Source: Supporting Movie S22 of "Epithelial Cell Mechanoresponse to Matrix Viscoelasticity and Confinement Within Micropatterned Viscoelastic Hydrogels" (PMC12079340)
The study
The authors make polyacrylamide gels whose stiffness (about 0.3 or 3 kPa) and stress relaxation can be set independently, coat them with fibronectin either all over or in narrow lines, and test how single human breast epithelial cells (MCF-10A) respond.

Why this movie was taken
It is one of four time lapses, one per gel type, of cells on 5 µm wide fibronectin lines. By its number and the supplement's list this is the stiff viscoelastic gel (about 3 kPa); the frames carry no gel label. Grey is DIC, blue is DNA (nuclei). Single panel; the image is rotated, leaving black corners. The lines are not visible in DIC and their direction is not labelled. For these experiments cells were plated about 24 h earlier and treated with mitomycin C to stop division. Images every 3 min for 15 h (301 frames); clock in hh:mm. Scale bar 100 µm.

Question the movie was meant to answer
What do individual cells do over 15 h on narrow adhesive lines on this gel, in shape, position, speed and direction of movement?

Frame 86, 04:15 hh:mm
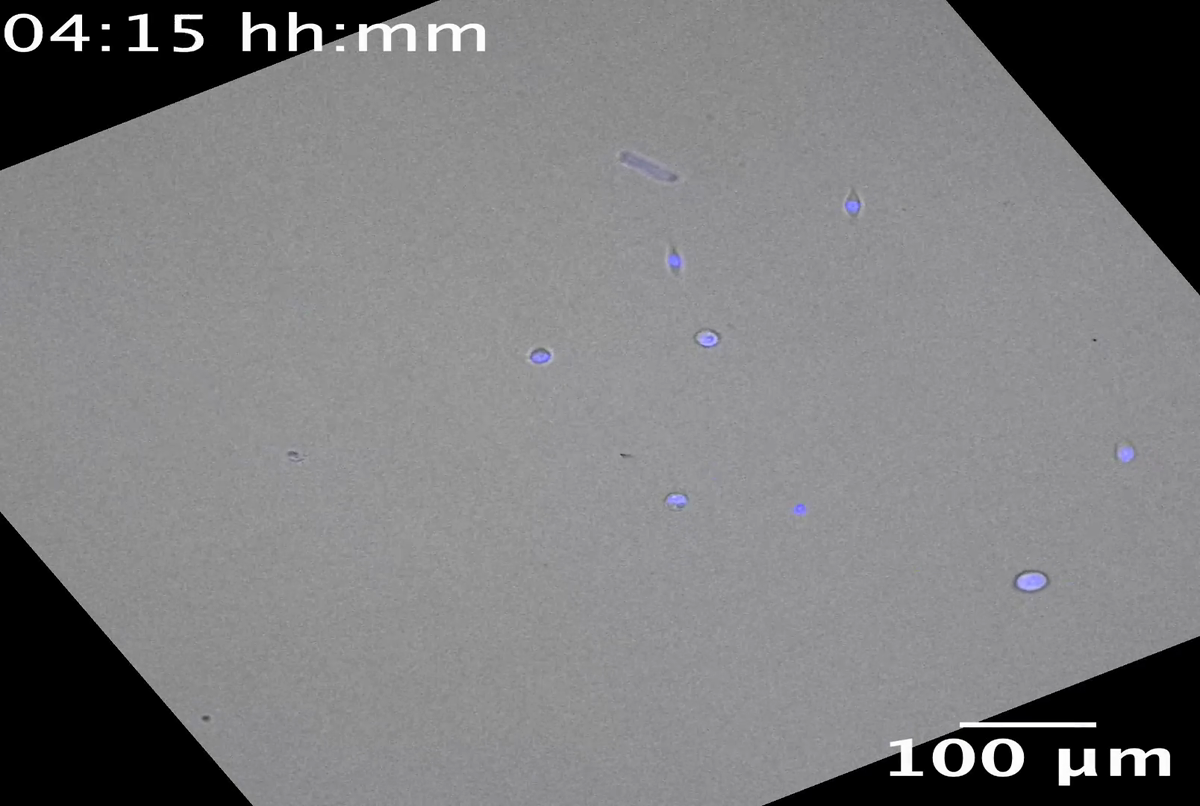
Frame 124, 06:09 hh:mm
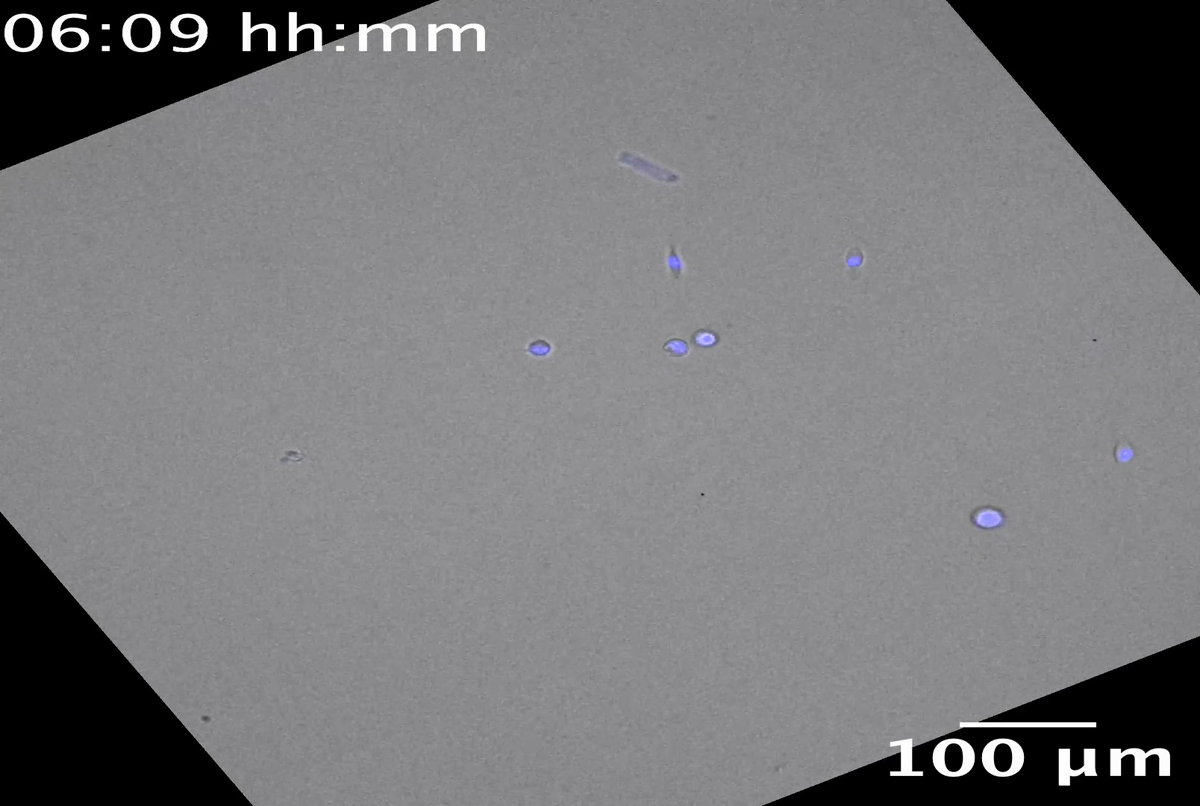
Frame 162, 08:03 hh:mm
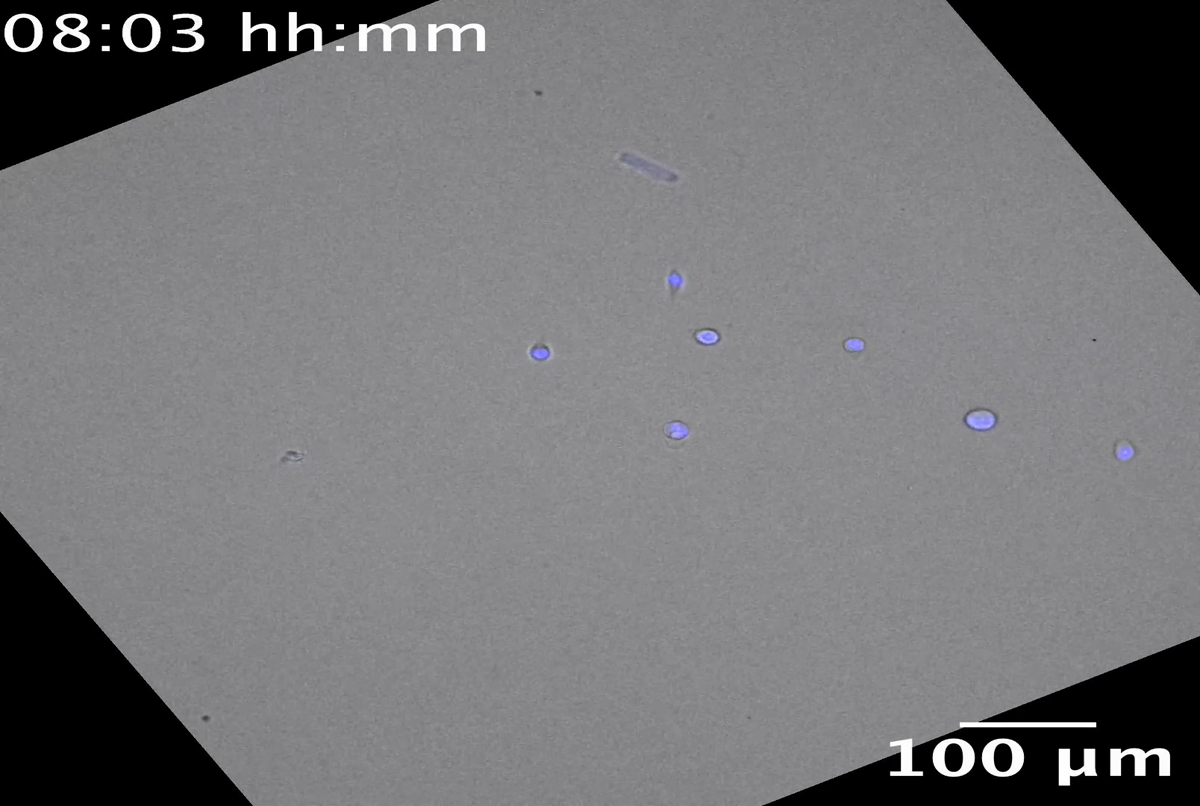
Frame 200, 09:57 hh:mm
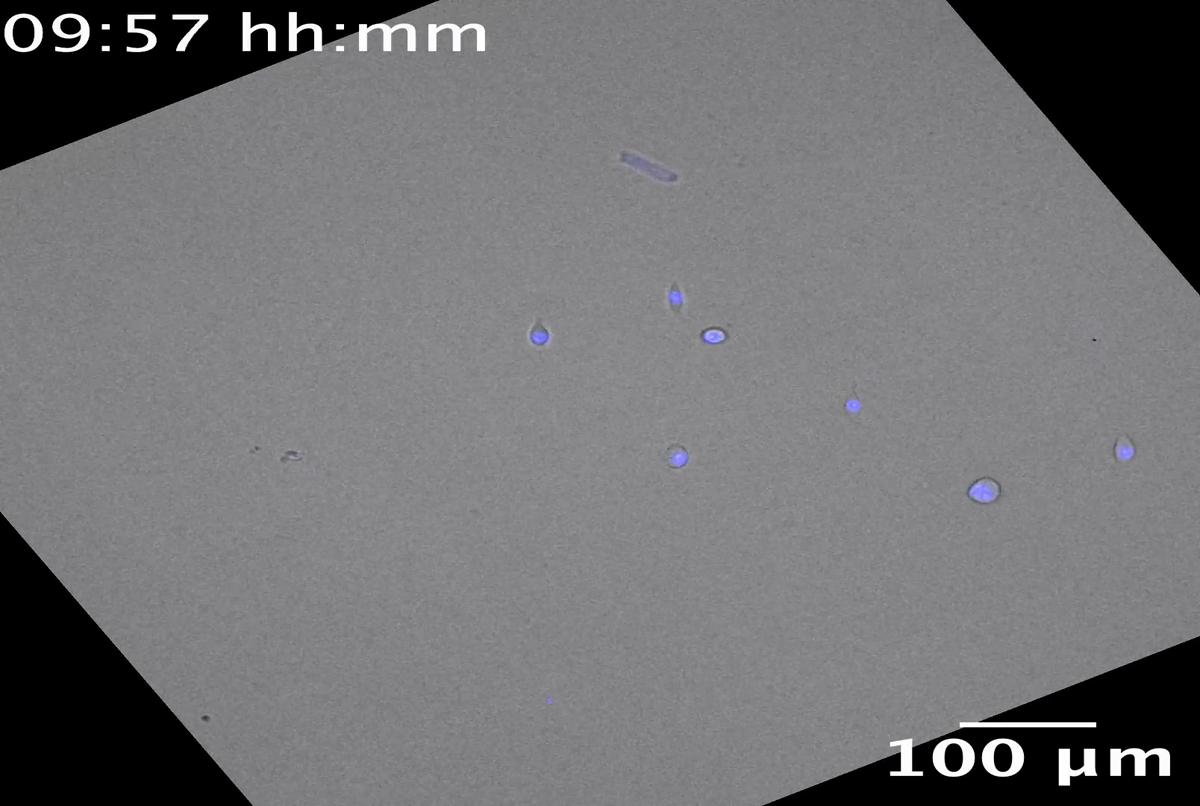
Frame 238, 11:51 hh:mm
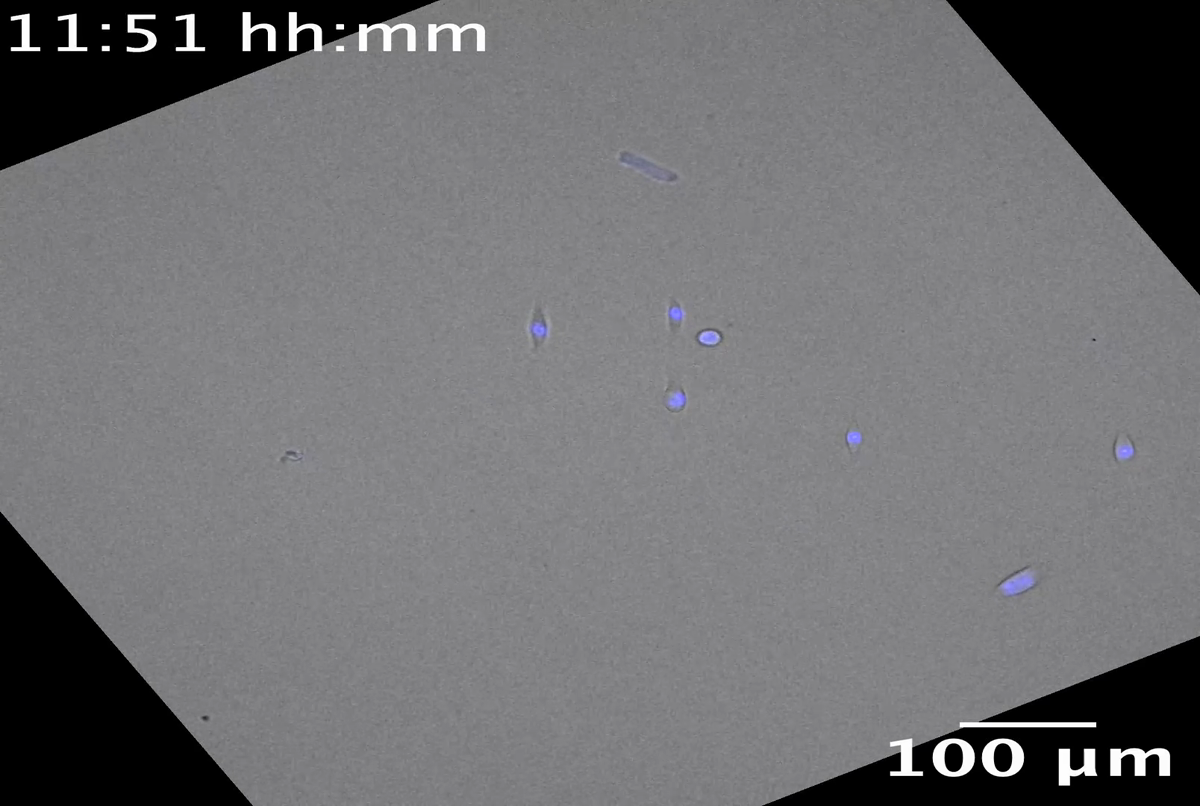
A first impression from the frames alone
The large cell crosses between its home spot and its track three times through nearly the same place. The cell joined its track near 04:42-05:06. After a long axial excursion it left near 11:20-11:33 at almost the same axial position (within about 10-20 µm), returned to within about 8 µm of its starting place, then crossed back and regained the track at about the same point by 13:40. Weak off-pattern adhesion would predict scattered exits, not a reused crossing. Either a fixed off-pattern adhesive bridge exists, or the cell follows matrix or membrane it left on its first crossing. Its first slide also ran against the direction in which free particles drift, so passive transport is unlikely. The crossings are seen; the bridge or trail is inference.

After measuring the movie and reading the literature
A cell reuses one curved off-line path
In a 15-hour movie one breast epithelial cell of seven crossed three times between an off-track resting spot and its track about 42 µm away, along the same curved path to within a few micrometres; why that path exists was not tested, and an accidental sticky strip is the simplest guess.

What the path is made of was not tested and cannot be from these files. What is seen concerns one cell of seven, in three of three crossings.

A cell plated on narrow fibronectin lines should stay on them. Here one large, mostly round cell begins at a spot that appears to be off the printed lattice, rests there about three and a half hours, and moves to a track 42 µm to the side. It runs some 180 µm up that track, comes back, returns to its starting area, and regains the track. The first reader suspected that the crossings coincide. Full-rate tracking confirms it.

The frames are stretched about 1.49-fold horizontally. Corrected, each crossing is a U-shaped arc: along the line axis from home, round a turn 27-34 µm from the starting level, and up onto the track. The arcs lie 2.4-4.3 µm apart on average. The same cell's repeat passes on its track lie 1.8-2.4 µm apart, so it keeps to the arc almost as closely as to the track. A straight slide would miss by 14-17 µm. In the two later crossings the cell is elongated along the arc; in the first it was round. Fixed dust did not move appreciably, and one floating particle passed the other way. Drift is a poor account.

I favour a fixed adhesive strip from imperfect stamping, at 55%. The first filmed pass already took the curve, and printing on polyacrylamide is known to be imperfect (PMC5752030). Evidence against this is real. Uneven columns in this field looked like a print defect, but the soft-gel movies also show uneven columns or off-column cells without repeated crossings, and the other off-lattice cell here never left its place. The paper's labelled lines look clean.

The main rival, at 32%, is the cell's own trail. Mitomycin-treated kidney cells leave fibronectin and laminin and stay within visited ground (PMC8257581), and this cell's reversals fit. A curved first wander followed by two retracings would look the same. Against it, mid-arc times were 39, 42 and 15 minutes, so the second pass was no faster. DIC shows no mark on the arc, but it does not show the printed lines either.

No repeated crossing was found in three other line movies. I found no mention in the source paper, whose stiff viscoelastic example is a straight track. What is left as new is one cell's curved retracing, cause open. Labelled fibronectin in that field, then a stain for cell-made matrix, would decide.

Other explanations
(1) Self-laid trail, from the first crossing or the unfilmed ~24 h before, about 32%. For: mitomycin-treated isolated epithelial cells are held to their own footprint (PMC8257581); the cell turned at the top (Y about -167), came back past its start level and turned at home; the first crossing was the slowest. Against: the second pass was no quicker through mid-arc (39, 42, 15 min) and track speed rose too (1.02 to 1.24). A filmed-only trail cannot set the first pass, but neither does the first pass need one: a free cell may wander in a curve and then retrace it. So the first-pass argument is not decisive.
(2) Home is on another printed line with a bridge between lines, about 8%. Fig. 1h shows ~49 µm pitch by eye, which would put a line ~8 µm from home. Against: S21 columns are ~103 µm apart.
(3) Chance on weakly adhesive gel, about 4%. Against: 2.4-4.3 µm overlap of a curved path.
(4) Drift, flow or tracking error, about 1%. Against: fixed dust, both directions on one arc, one particle moving the other way.

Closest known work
PMC8257581 (opened): isolated mitomycin-treated MDCK on printed fibronectin lines oscillate within visited ground and leave fibronectin and laminin; footprint effects in 1D and 2D. Same: reversal and return along own path. Left as new: one MCF-10A cell on a viscoelastic gel retracing a curved detour off its track, cause unknown.
PMC10431708 (opened): fibroblast membrane tracks guide cancer cells; another cell's trail.
PMC5752030 (opened): limited fidelity of microcontact printing on polyacrylamide; cites stamp collapse and non-uniform contact. Makes a printing defect ordinary.
PMC7153896 (abstract only): turning at ends of short microlanes.
PMC7511357 (abstract only): protrusions bridge micron-scale gaps.

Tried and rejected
Straight chord and mirrored arc (14-21.5 µm off). A 33 µm pitch fitting the columns, dropped because S21 columns are ~103 µm apart. A shared wiggle of the track at Y -40 to -20: first pass and return differ by up to 8 µm. Visible trail in median DIC or blue: none; blue ghosts follow the cell's own past positions and look like compression residue. Speed-up on each pass: not seen in mid-arc times. Irregular columns as proof of a print defect: weakened by S23 and S24.

